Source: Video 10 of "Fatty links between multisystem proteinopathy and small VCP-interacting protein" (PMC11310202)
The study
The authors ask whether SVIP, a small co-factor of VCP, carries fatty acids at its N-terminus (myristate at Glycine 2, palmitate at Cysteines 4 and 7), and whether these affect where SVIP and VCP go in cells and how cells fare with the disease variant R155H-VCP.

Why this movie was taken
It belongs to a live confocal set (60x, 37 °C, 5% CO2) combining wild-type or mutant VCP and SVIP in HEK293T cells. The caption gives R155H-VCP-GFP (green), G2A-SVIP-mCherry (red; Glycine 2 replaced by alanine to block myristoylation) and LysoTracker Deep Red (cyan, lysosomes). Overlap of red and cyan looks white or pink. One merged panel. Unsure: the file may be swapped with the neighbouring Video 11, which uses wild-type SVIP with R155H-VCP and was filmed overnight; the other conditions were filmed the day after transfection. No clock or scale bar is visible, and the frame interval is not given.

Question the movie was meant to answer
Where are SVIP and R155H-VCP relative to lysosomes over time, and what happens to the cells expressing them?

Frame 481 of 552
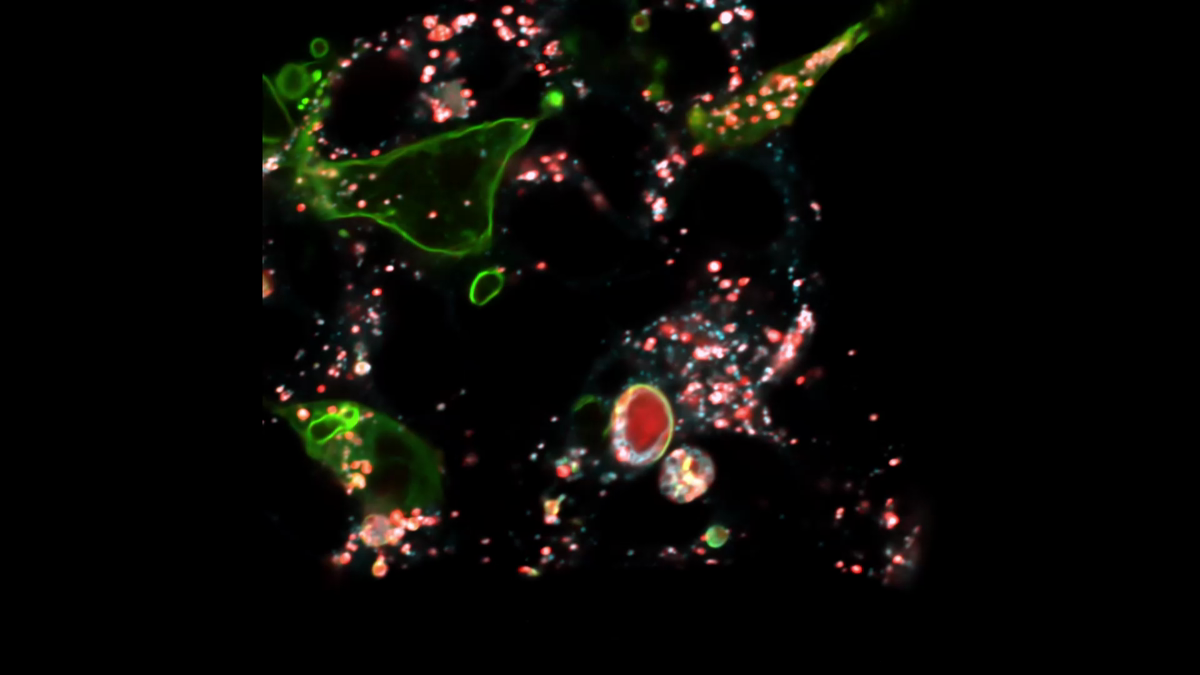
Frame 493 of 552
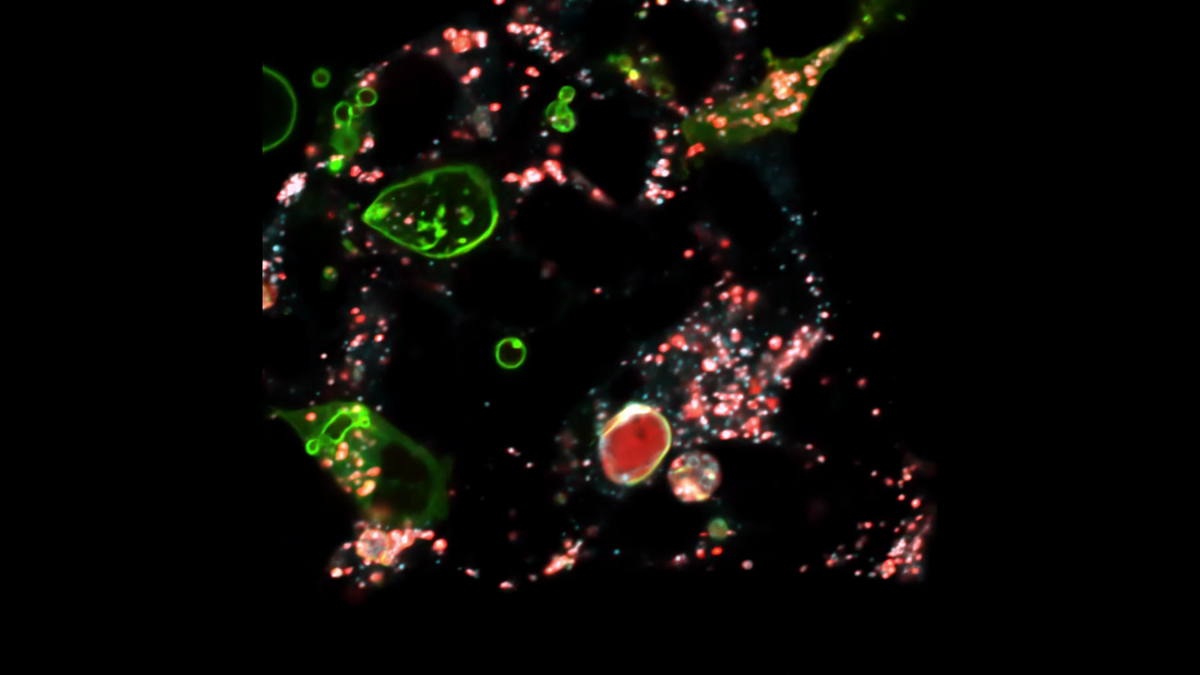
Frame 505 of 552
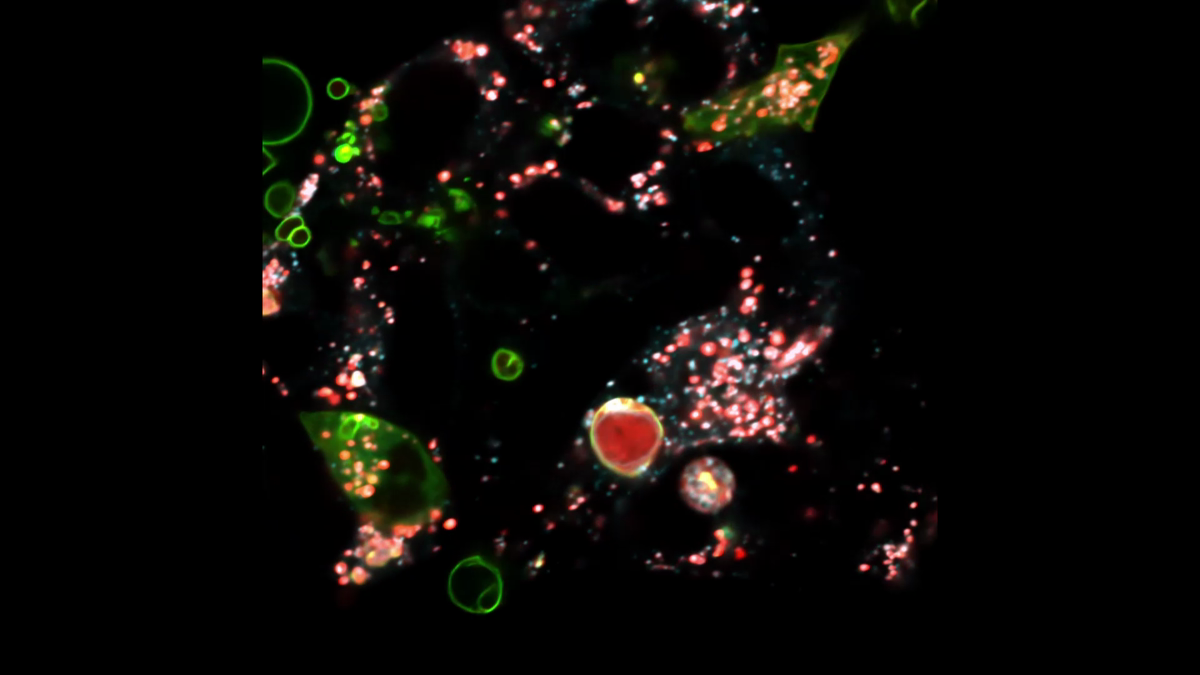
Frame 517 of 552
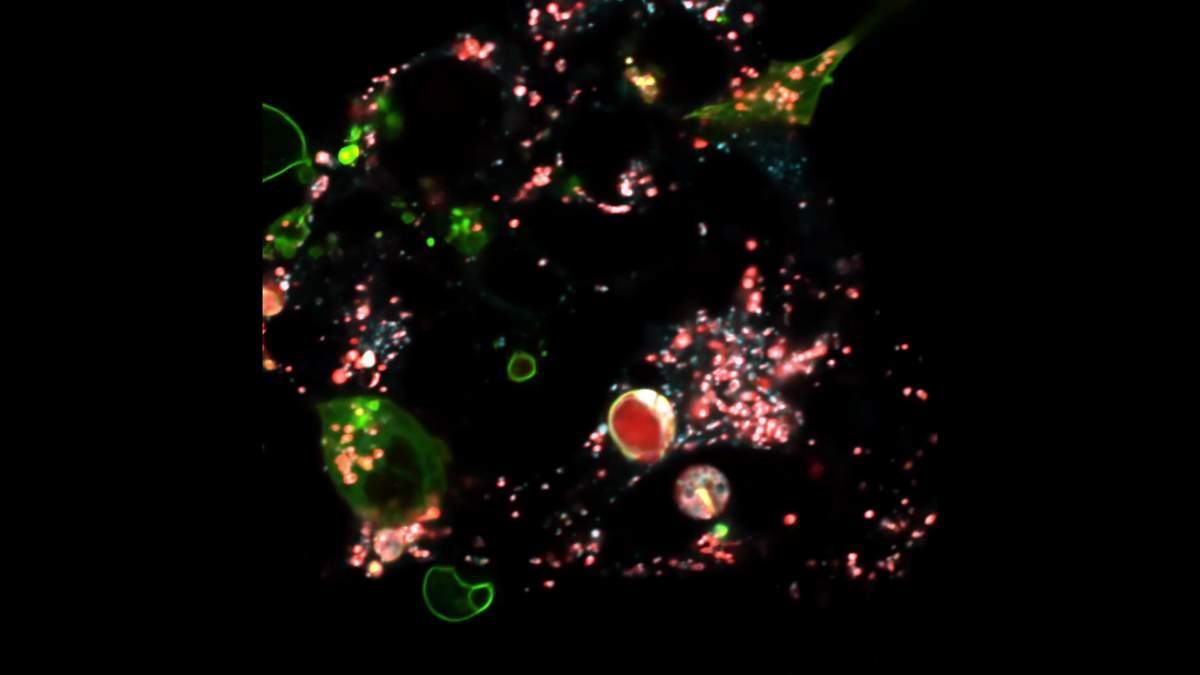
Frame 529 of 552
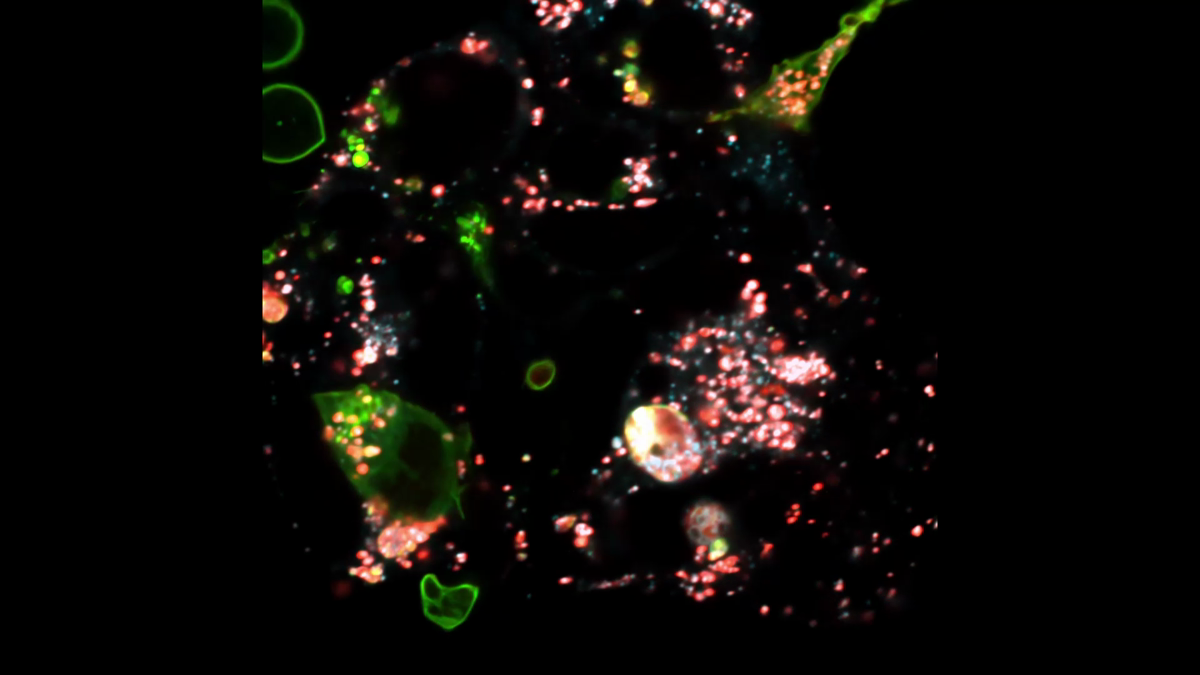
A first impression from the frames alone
A possible cell-in-cell: a VCP/SVIP-rimmed body with an SVIP-filled, VCP-poor core arrives within one recorded step. Frames: at 479 there is only a small SVIP–LysoTracker cluster with some haze. At 481 a large oval body is there, with a shared VCP–SVIP rim, a homogeneous SVIP core with little VCP, and LysoTracker-positive contents between core and rim. The compact sphere next to it and most vesicles of the host cell look similar in 479 and 481, which argues against a whole-field focus jump. The core later becomes eccentric and shrinks in view by 529. Inference: a core with SVIP but no VCP resembles, far more strongly, the nucleus of the interior VCP cell (409–457). The body could therefore be an entire shrunken expressing cell, engulfed or invading as in entosis, with its nucleus, lysosomes and cortex still arranged in order. The earlier notes favoured mixed contents or a vacuole; this reading gives each layer a cell-like identity. A giant SVIP-filled vacuole remains possible.

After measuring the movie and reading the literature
A cell-like ball appears among another cell's lysosomes
One layered ball that shows up among another cell's lysosomes is probably a small rounded cell with its own nucleus, but the movie has no DNA stain or depth series, so neither the nucleus nor any swallowing by the other cell is shown.

The decisive tests, a DNA stain, a depth series and a host membrane marker, do not exist for this movie. What follows concerns one body in five images.

The reader saw something real. Beside the compact LysoTracker sphere, an oval body is sharp at frame 481 and remains to the end. It is about 82x64 pixels, with a red core poor in VCP, a shell rich in LysoTracker and SVIP, and a thin VCP/SVIP rim. The core is even, unsaturated, and has dark spots like nucleoli.

Is the core a nucleus? Measured nuclei in Videos 9 and 11 (two each) are SVIP-filled and VCP-poor, and in Fig. 4D two of three compact rimmed bodies have a core showing both DAPI and SVIP. In Video 7 the one cell shrinks to a ball with VCP granules around a red core. But the first two use SVIP mutants. With wild-type SVIP, as here, the Video 8 nucleus and the interior cell's nucleus are only faintly red, about thirteen-fold below this core; Video 7's deep zone is not clearly VCP-poor by my depth measure; the matching Fig. 4D panel shows no clear SVIP-filled core. Other cells seen dying in this movie became green ghosts instead. I therefore put cell identity at about 75%, with a giant vacuole at 15%.

How did it arrive? The site brightens one image before, from 18 to 140 in red and 20 to 107 in LysoTracker, while the field does not jump. The core later gives way to shell signal at 529. A round body crossing the focal plane would do both, but a growing vesicle cluster or fast sideways arrival would also fit the first.

Is it inside the host? Untested. Haze borders some sides and is near background on others, yet much of that side was already dark before arrival, so this neither shows nor excludes enclosure. Motion relative to the host is too poorly matched to decide. No entry, host membrane or crescent nucleus is seen. Kidney-derived and other normal lines engulf dead neighbours (PMC6695441), so a proven case would be of a known kind. Entosis has no specific support.

The film is R155H-VCP with wild-type SVIP: the supplement and the pixels agree against the article's list. Rapid death in that condition is reported.

Conclusion: probably one rounded expressing cell lying on or between its neighbours; engulfment about 16-18%, and low interest until a z-stack with DNA and membrane dyes exists.

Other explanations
1. Cell-in-cell (engulfed or invading): about 18%, counted within cell identity; active entosis about 4%. For: host vesicles and haze at the same plane on the east, south-east and partly south-west. Against being shown: haze 6-16 px outside is near background (0-5) in several north to west sectors. That test is inconclusive: most of those sectors were already 0-2 at 469, before the body was sharp, and single ones reach 28 at 493 and 24 at 505. Body and host patch displacements differ by about 13-19 px per step, but host matching is poor (NCC 0.23-0.43), and an engulfed cell could move too. 
2. Giant SVIP-filled vacuole or autolysosome: about 15%. For: SVIP makes VCP-positive juxtanuclear vacuoles in HeLa (PMC3164199); the 469 signal could be a growing vesicle cluster (a 29x23 px component); WT-SVIP nuclei are dim. Against: core low in LysoTracker, nucleolus-like spots, size like a nucleus or small cell; in HeLa SVIP did not colocalise with VCP in those vacuoles. 
3. Apoptotic fragment or mixed contents: about 8%. 
4. Whole-field focus jump, splice or display artefact: about 2%. Entry by focus versus fast sideways arrival or growth within the step is not separated.

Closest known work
PMC11310202 (source, opened): same condition and death; Fig. 4D has fixed bodies of the same layout with DAPI (different SVIP mutant). Nearest. PMC6695441 (opened): all 21 normal cell lines tested, including adenovirus-immortalised human embryonic kidney cells, can engulf heat-killed neighbours, with fixed-cell criteria such as a crescent host nucleus; no VCP or SVIP. PMC3164199 (opened passages): SVIP relocates VCP to plasma membrane, foci and juxtanuclear vacuoles in HeLa; no cell-in-cell. PMC7822940, PMC10907354 (search openings only): entosis, not VCP/SVIP. Checks gave no VCP/SVIP engulfment paper. Left as new: only one live example of a layered body in this condition; engulfment, which would be the new part, is untested.

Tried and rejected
Matching the core to the interior VCP cell's nucleus: some pattern likeness at 433, not in level, and it fades as VCP signal enters that nucleus (G-B 1.5 to 8.1). Video 8's WT/WT nucleus does not match. Haze enclosure test inconclusive. Motion coupling inconclusive. Automatic sphere tracking was mixed: smoothed LysoTracker maximum is 40-88 at 349-397 and 128 at 409, but also dips to 51 at 301, and the zone catches other objects. ROIs on the dying cell at 193/205 and one Video 11 ROI were misplaced or mixed and are not used. Fig. 7B's 20-min labels suggest 20 min per image; panels were not matched, so no times are given.

